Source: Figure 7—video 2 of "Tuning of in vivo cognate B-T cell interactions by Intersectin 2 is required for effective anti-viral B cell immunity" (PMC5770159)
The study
The authors use mice lacking ITSN2, an activator of the small GTPase Cdc42 that also binds the actin regulators WASp and WIP, and test what the protein does in B cells during immune responses to immunisation and viral infection.

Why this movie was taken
To watch B and T cells specific for the injected antigens inside a lymph node. Wild-type B cells (cyan, CTV dye) and Itsn2-/- B cells (green, CFSE dye), both carrying a receptor for hen egg lysozyme (HEL), were transferred into the same wild-type mouse with ovalbumin-specific OTII CD4 T cells (red, SNARF-1 dye). The mouse was then immunised in the footpad with microspheres coated with HEL and ovalbumin. About 18-20 h later the draining popliteal lymph node was explanted and imaged by multiphoton microscopy. Single panel showing part of the node; printed clock from about 1 to 98 min, about 66 s per time point. Scale bar 10 µm. The paper does not explain the drawn circles or the white overlap areas.

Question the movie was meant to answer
How do B cells of each genotype behave around T cells, do they make contact, and how long does any contact last?

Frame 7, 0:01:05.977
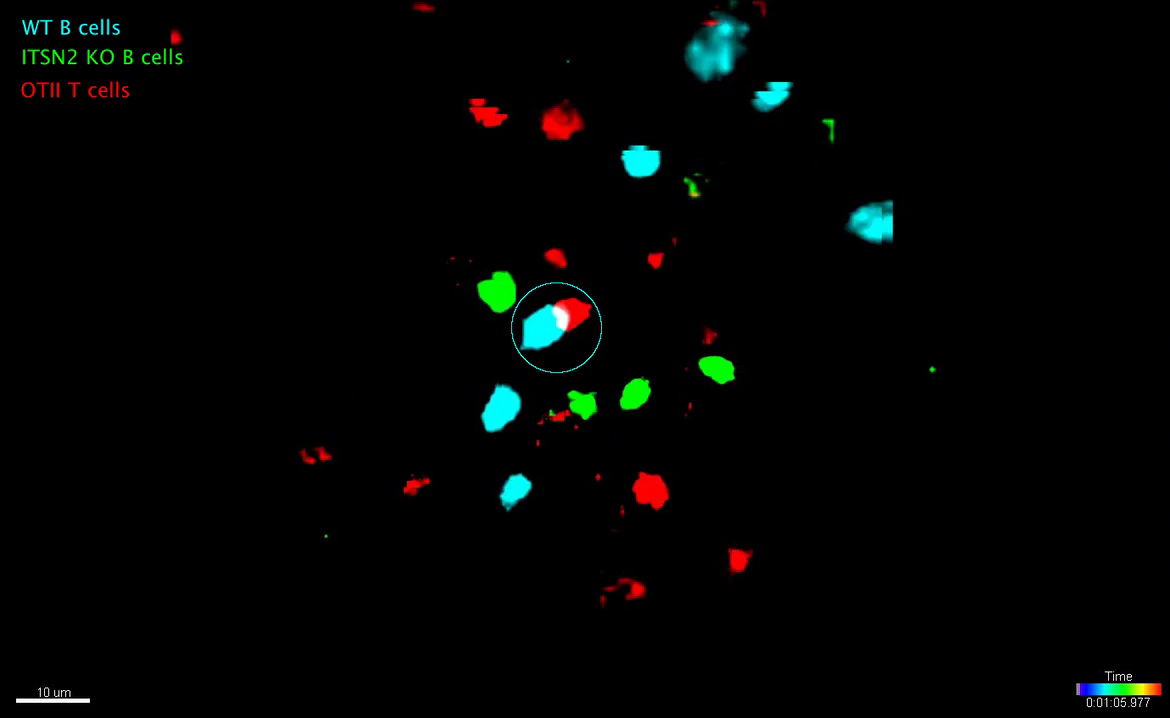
HEL-specific B cells that bind the microspheres through their receptor can internalise antigen, process the linked ovalbumin and display its peptide on MHC class II. In other lymph-node studies, such B cells then move toward the follicle border, where OTII T cells recognise the peptide. Integrins and SLAM-family receptors help hold the pair together while the T cell delivers CD40L and cytokines, supporting B-cell proliferation and entry into germinal centre or plasma cell fates. Building and keeping that contact requires actin remodelling, so losing ITSN2, a Cdc42 activator, could impair it through motility, antigen handling or adhesion. Because both genotypes share one node and one T-cell pool, a difference would point to the B cell itself.

At about 18–20 h, B cells of both genotypes already mingle with T cells, so the knockouts have reached this region. One wild-type B cell appears engaged with a T cell: the circled pair meets along a broad face, and the B cell is elongated toward its partner. The white overlap supports close apposition, though cells stacked in depth could also overlap. A knockout B cell lies a few micrometres away without an evident partner, and another sits beside small T-cell fragments, probably parts of cells at other depths. One frame cannot show how long any contact lasts.

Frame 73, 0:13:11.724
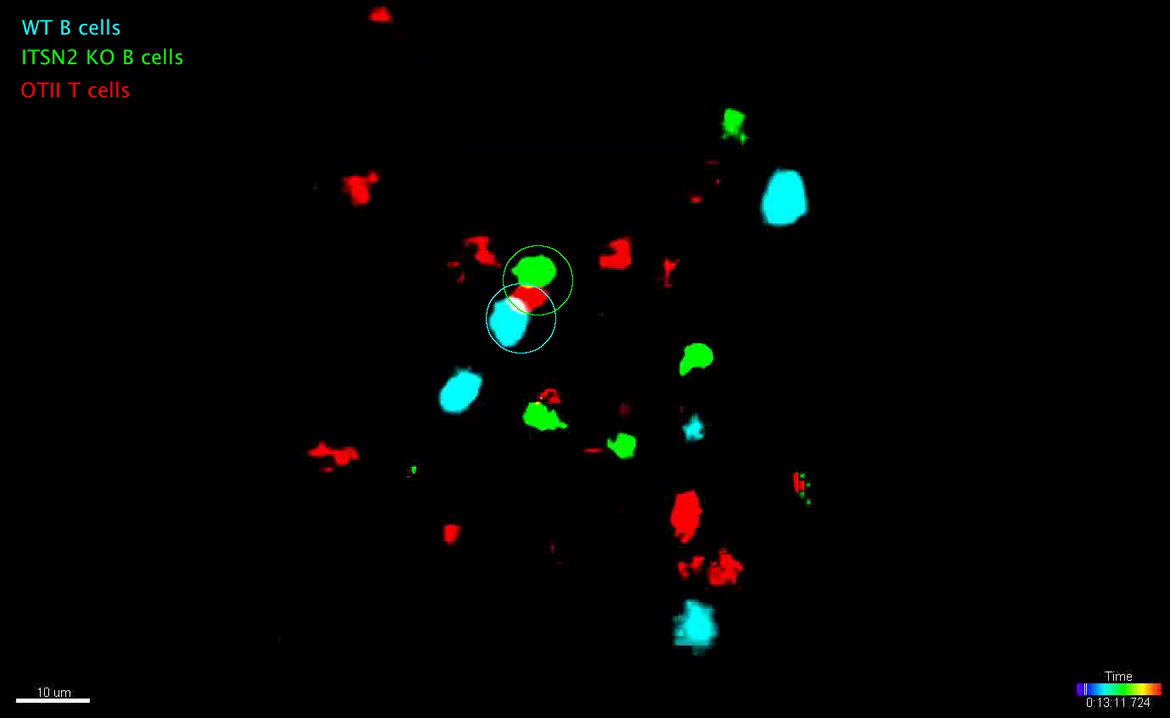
A T cell is now engaging B cells of both genotypes: it sits between a wild-type B cell and an ITSN2-deficient B cell, with the circles marking both contacts. The knockout cell, earlier unpartnered, touched the pair by about 3 min, drew back, overlapped the T cell broadly at about 6.5 and 9 min, separated again near 11 min, and has now returned. So losing ITSN2 does not prevent B cells from reaching or touching a T cell, although this attachment looks intermittent.

A wild-type B cell touches the T cell at every time point of the interval, but it may not always be the same one. A second wild-type B cell abuts the pair at about 2 min, and at 5.5 min two wild-type bodies lie together with the T cell over one of them. A minute later the T cell is at the stretched tip of the other, while its earlier neighbour sits apart, so partners may have been exchanged. The stretching cell probably protrudes by actin assembly. Simultaneous contacts could let B cells compete for T-cell help, with peptide–MHC and adhesion favouring one partner. The changing overlap may partly reflect cells turning in depth, and does not measure synapse strength.

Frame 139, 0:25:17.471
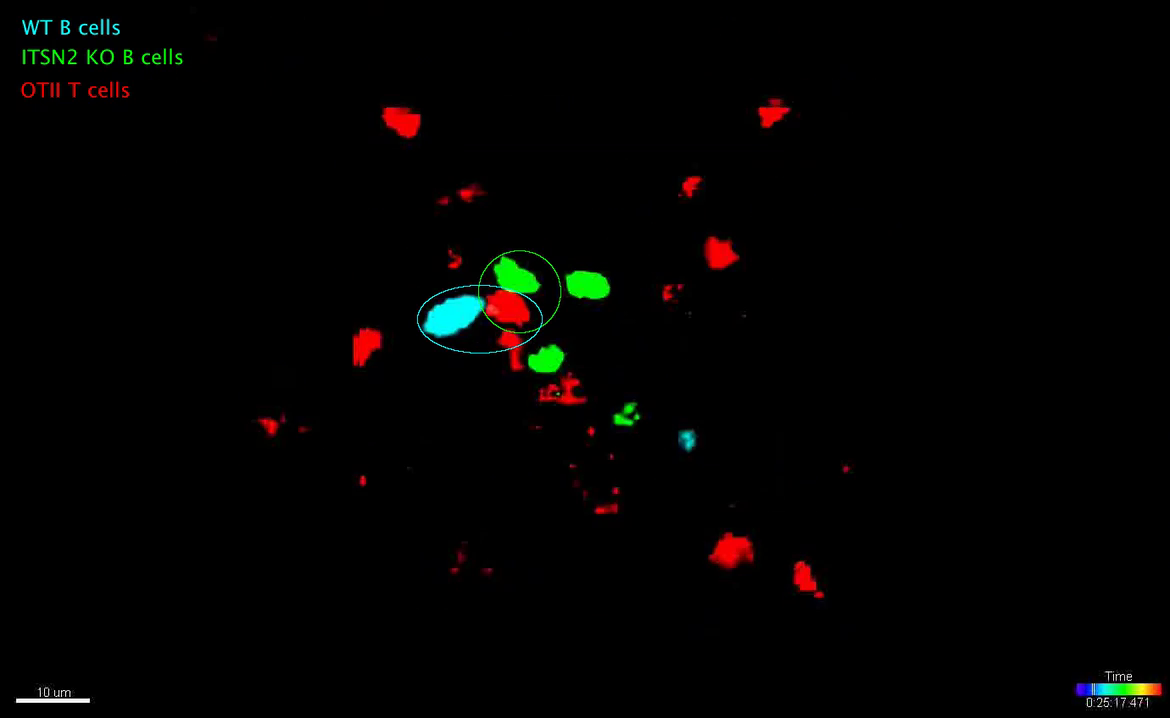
The wild-type B cell and T cell stay in contact throughout this interval while the knockout contact is lost and later renewed. The knockout cell lets go by about 15 min and drifts away, whereas the wild-type pair flattens into a broad shared face by about 19 min. By 21 min the T cell has passed beneath the B cell to its other side. The second wild-type cell comes alongside during this passage but stays separate and then leaves, so the T cell probably crawled around its partner, or the conjugate turned while attached. Adhesion that survives such movement would give CD40L and cytokine signalling more time.

At about 23 min a small knockout profile overlaps the T cell. A minute later it lies joined to a larger knockout cell that abuts the T cell along a broad face, and one knockout still touches it now. The earlier knockout had stopped only a few micrometres away, so the larger cell may be that one returning and the small profile a newcomer from another depth. Another knockout cell overlaps T-cell material lower down around 21–23 min, then separates.

The wild-type cell is now elongated and meets the T cell at its tip with very little overlap. One cluster cannot establish a genotype difference.

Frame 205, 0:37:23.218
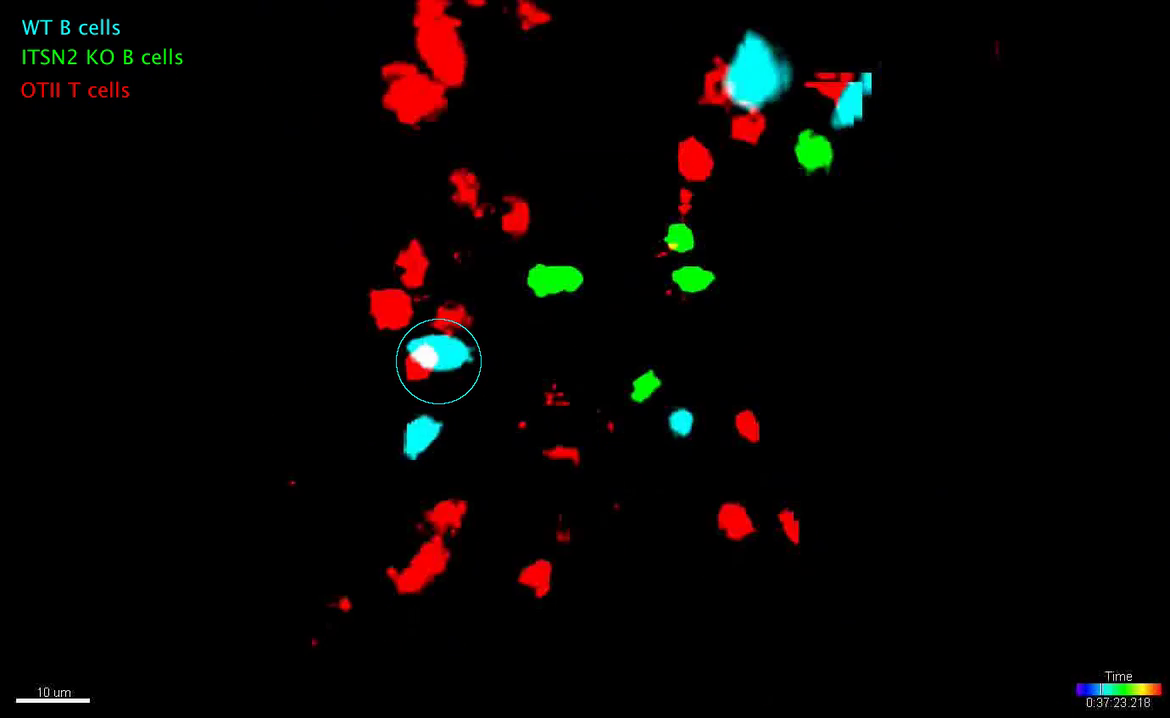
The wild-type B cell keeps its T-cell contact while the knockout partner lets go. Broad overlap is back by about 27 min, and a wild-type–T-cell contact is present at each later time point. At about 31 min the B cell stretches between two T cells, touching both. By 33 min only one is evident, almost wholly overlapped, so the contact either persisted or passed to the second T cell. The near-complete overlap at about 33 and 35 min probably means one cell lies above the other, not a larger synapse; now they are partly side by side. Sustained integrin adhesion with continual actin remodelling could keep such a mobile pair together.

The knockout cells near this pair drift as neighbours without lasting T-cell contact, though one farther off now overlaps a T-cell fragment. Wild-type cells vary too: one newcomer touches T cells, while a rounded one stays unpartnered and nearly stationary. Genotype alone therefore does not determine engagement.

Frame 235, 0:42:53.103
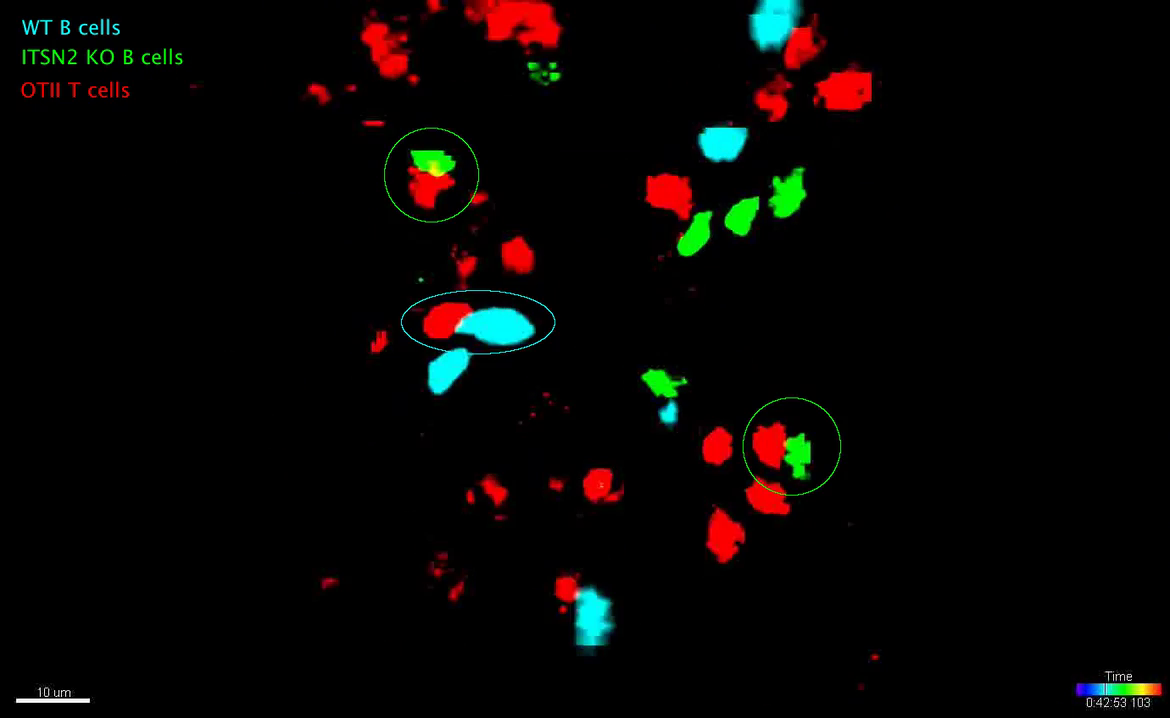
The wild-type pair stays joined for the whole interval, while a motile knockout B cell makes only brief contacts. That knockout cell moves off at roughly 7–8 µm per minute, overlaps a T cell at about 39.5 min and separates within the next minute. It then slows, and a T cell comes up to meet it by 43 min, so either partner can start an encounter. Its quick travel argues against a gross motility defect and suggests looking instead at adhesion or antigen presentation, though a T cell may also leave because the B cell shows little peptide–MHC.

A second knockout cell weakens any simple rule: it overlaps or abuts T-cell material from about 39.5 min until now, at least three minutes.

The wild-type B cell stretches until only its end touches the T cell, and both have shifted together. In other lymph-node studies B cells lead such conjugates and tow the T cell, which probably explains this. Another wild-type cell, farther down, also touches T-cell fragments.

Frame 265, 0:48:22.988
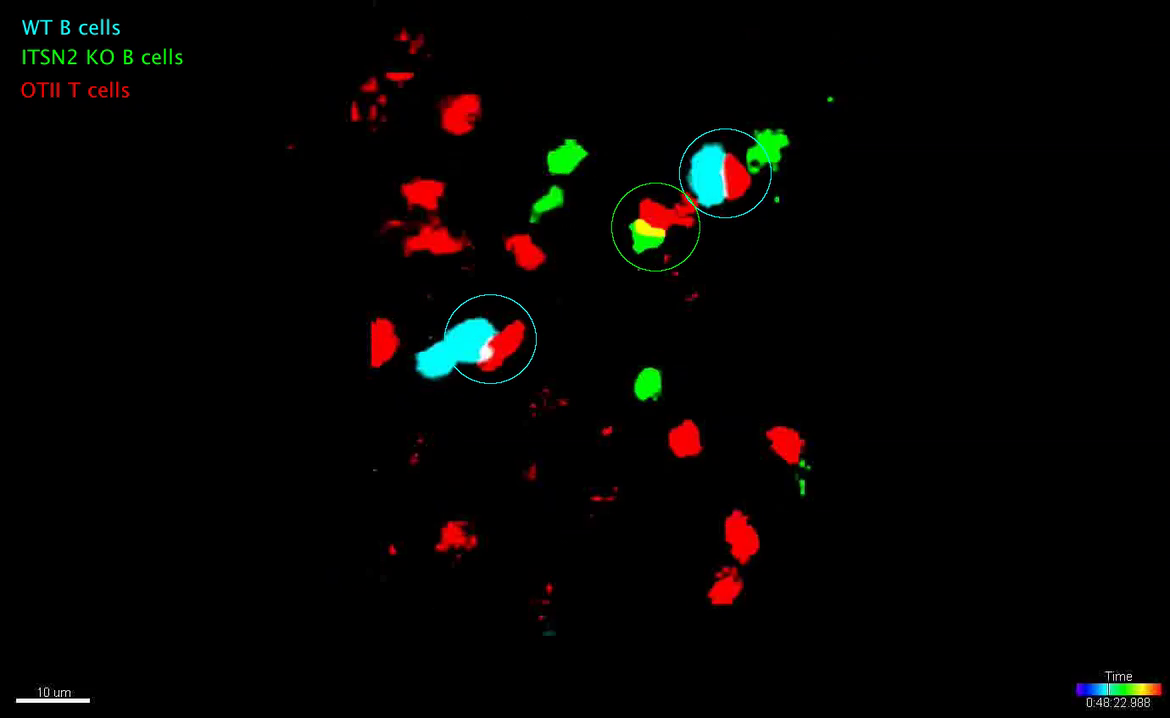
The wild-type B cell appears to hold or regain T-cell contact through a thin membrane tether. At 44 min two T cells lie beside it. A minute later one is separating while the B cell reaches the other with a narrow process, so this is probably a partner switch and not one unbroken conjugate. By 46 min the process spans about 5 µm. The B-cell body then advances, and the pair regains a broad, overlapping contact. Integrin adhesion at the tip with actomyosin contraction could do this.

A different wild-type cell, one that has come in from the upper edge of the imaged volume, gains a T-cell contact by about 45–46 min. The T cell's position around it changes before the two share a flat face, suggesting either sliding attachment or a partner change. The rounded wild-type cell seen earlier fades from view by 46 min without having gained a T cell.

A knockout cell also stays with a T cell from 44 min until now, and their overlap broadens. Another, in contact since about 39.5 min, keeps it through 47 min before only fragments remain; its outline is cut straight at the edge of the imaged volume, so it probably moved out of view. ITSN2 loss therefore does not preclude contacts lasting several minutes; the upper-left knockout contact, however, was gone within a minute.

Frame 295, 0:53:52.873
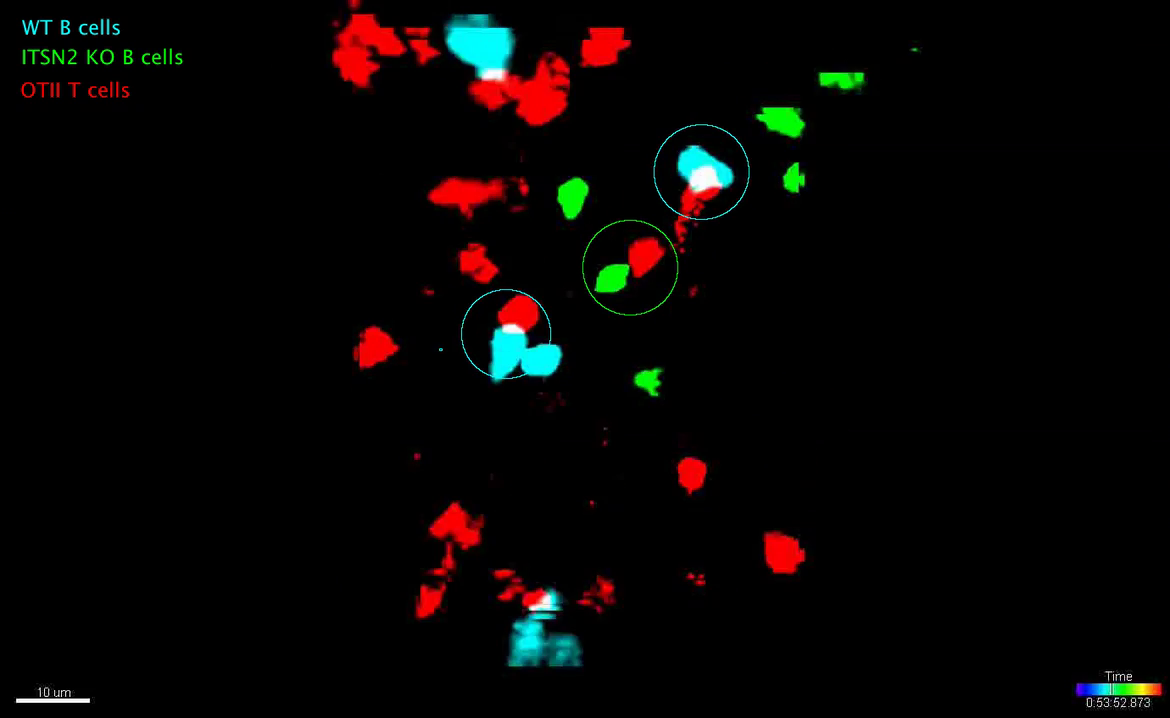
Both circled wild-type B cells keep T-cell contact while the partners rearrange, whereas the knockout contact loosens. In the pair with a second wild-type B cell beside it, the T cell is seen beneath, then to one side, then on the opposite face within about three minutes. Either the T cell crawls over the B cell or the conjugate rolls. Integrin bonds that form and break at a moving interface would allow this, so contact can last without a fixed synapse. The T cell of the other wild-type pair also shifts around its partner without losing overlap.

The knockout pair, joined since about 44 min, overlaps broadly at 49.5 min, parts within about a minute, then meets again with little overlap. Now the cells barely touch, if at all. They stay close, so re-engagement is easy; weaker adhesion or low peptide–MHC could explain the loosening, but so could rotation in depth.

Other wild-type B cells enter at the edges and now overlap T-cell material, while two knockout cells remain unpartnered.

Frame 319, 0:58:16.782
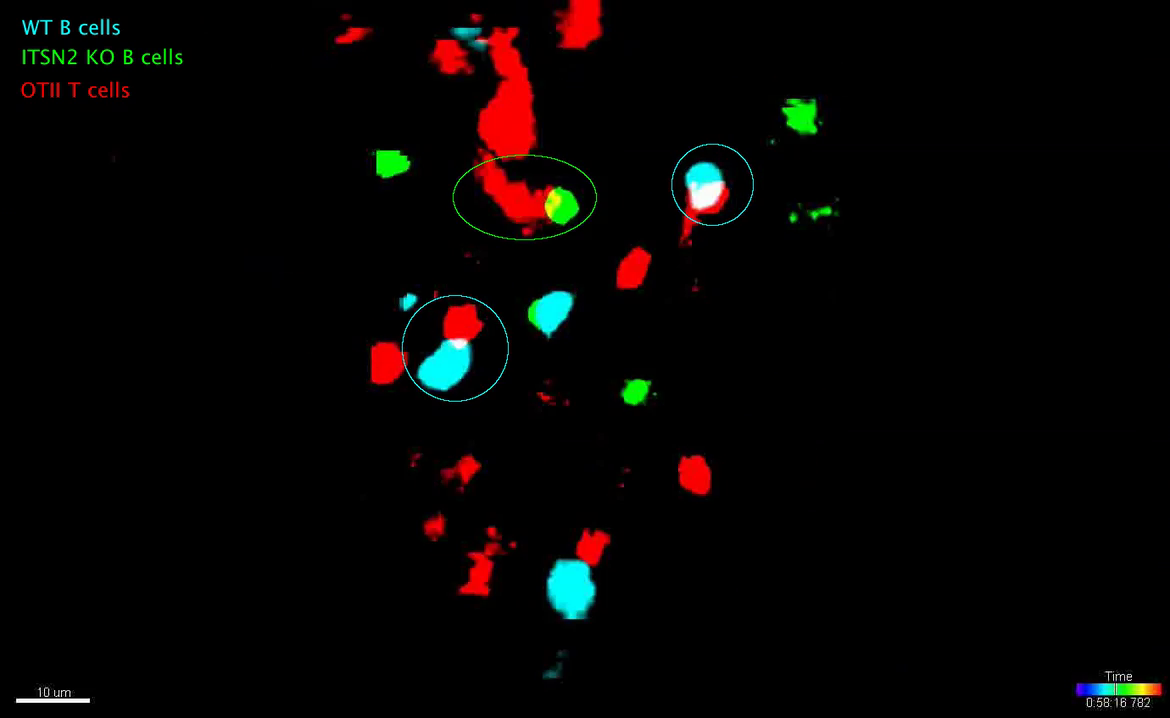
The loosened knockout pair has come apart: within about a minute the ITSN2-deficient B cell moves off its nearly stationary T cell, opening a gap of a few micrometres. That favours true detachment over rotation in depth, and they do not re-engage. The B cell then becomes closely overlapped with a wild-type B cell instead.

That wild-type cell had been sharing a T cell with the other member of its cluster. At 56 min the T cell almost wholly overlaps it, yet a minute later remains with its neighbour as this one leaves. This could be competition for help, though stacking in depth could mimic a brief exchange.

The other wild-type pair stays together while its T cell circles the B cell in about 4 minutes, reinforcing the idea of a mobile adhesive interface.

Meanwhile the upper knockout cell, long unpartnered, gains a contact: an elongated T cell now reaches it, and they overlap. T cells can therefore still engage knockouts; whether this attachment lasts is unknown.

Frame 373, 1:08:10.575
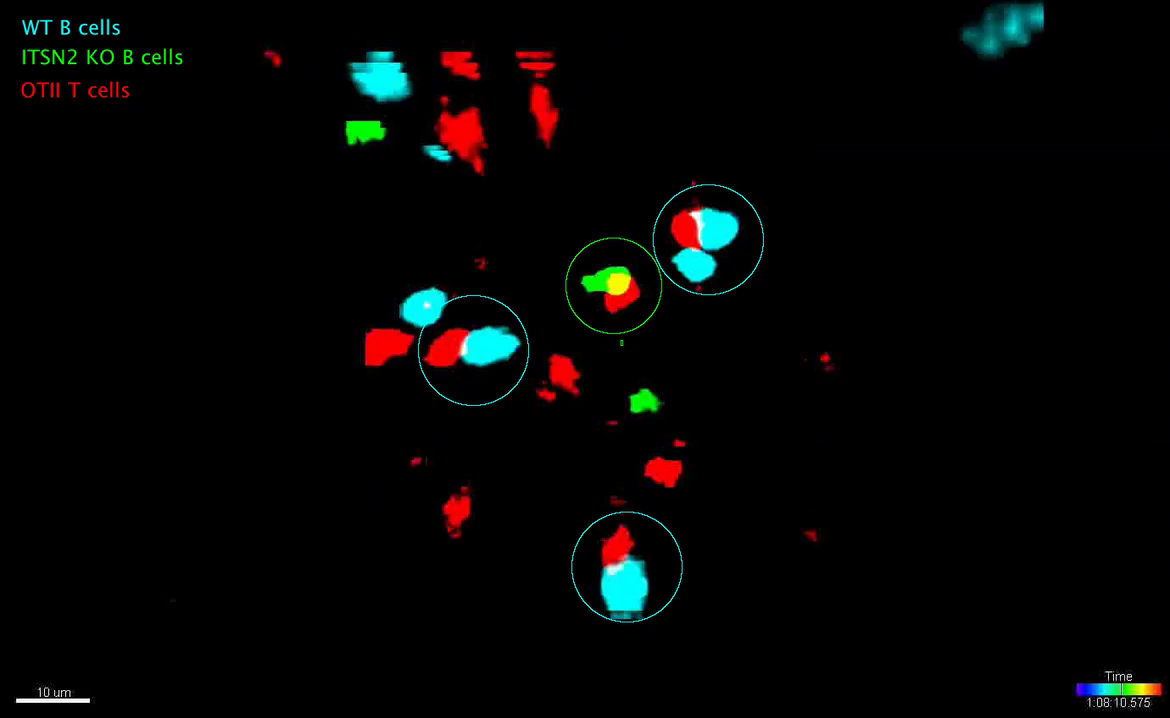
A T cell passes from a wild-type B cell to an ITSN2-deficient one. The knockout that had come alongside a wild-type B cell falls a few micrometres behind as that cell engages a T cell by about 1:00:30, then catches up and abuts it from 1:01:30. Between 1:02:40 and 1:04:50 the contacts swap, with no fresh image in between: the knockout now broadly overlaps T-cell material while the wild-type cell leaves and joins the wild-type–T-cell pair above. The knockout contact then holds for at least three minutes, until now. If this is the same T cell, which the sampling does not prove, the knockout can capture help beside a wild-type competitor, arguing against a complete adhesion or antigen-presentation failure.

The upper knockout contact proves short: overlap shrinks and a gap opens by 1:02:40, after about four minutes.

Two wild-type pairs stay joined throughout while their T cells shift around them, consistent with mobile adhesion. The lower wild-type cell first loses T-cell contact, then regains and holds it from about 1:05, so wild-type engagement can also be intermittent.

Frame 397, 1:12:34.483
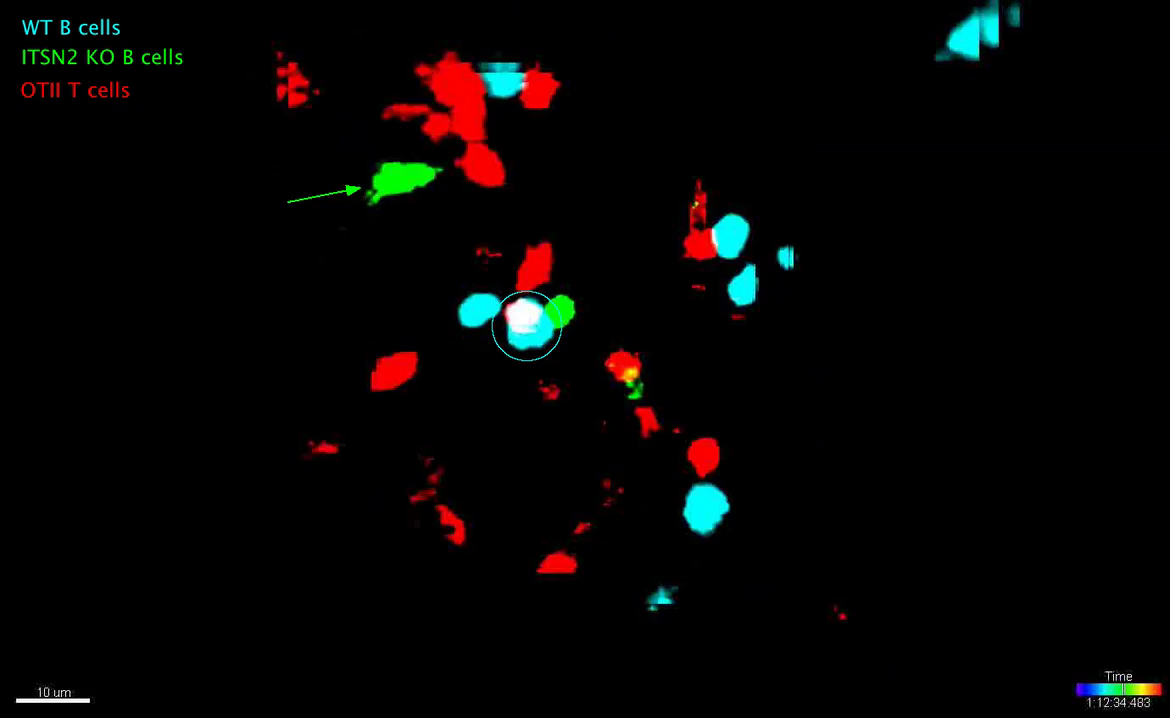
The ITSN2-deficient B cell that had captured a T cell loses it: their broad overlap shrinks to a near-touch within about a minute, and a clear gap opens by 1:10:22. The contact therefore lasted roughly 4–5 minutes, which points to poor retention more than failed capture. The knockout then crawls to the neighbouring wild-type cluster and now abuts it without evident T-cell overlap. The released T cell probably goes on to meet a small profile of another knockout, with overlap now.

In that wild-type cluster the T cell swings around its partner, and by 1:11:28 T-cell material overlaps two wild-type B cells at once. A minute later only one keeps overlap, consistent with competition for help, though two T cells may be involved. The right-hand wild-type pair stays joined, but the lower pair separates by 1:11:28, so wild-type contacts also end.

The arrowed knockout has stretched toward nearby T cells without clearly touching them, showing that it can still polarise.

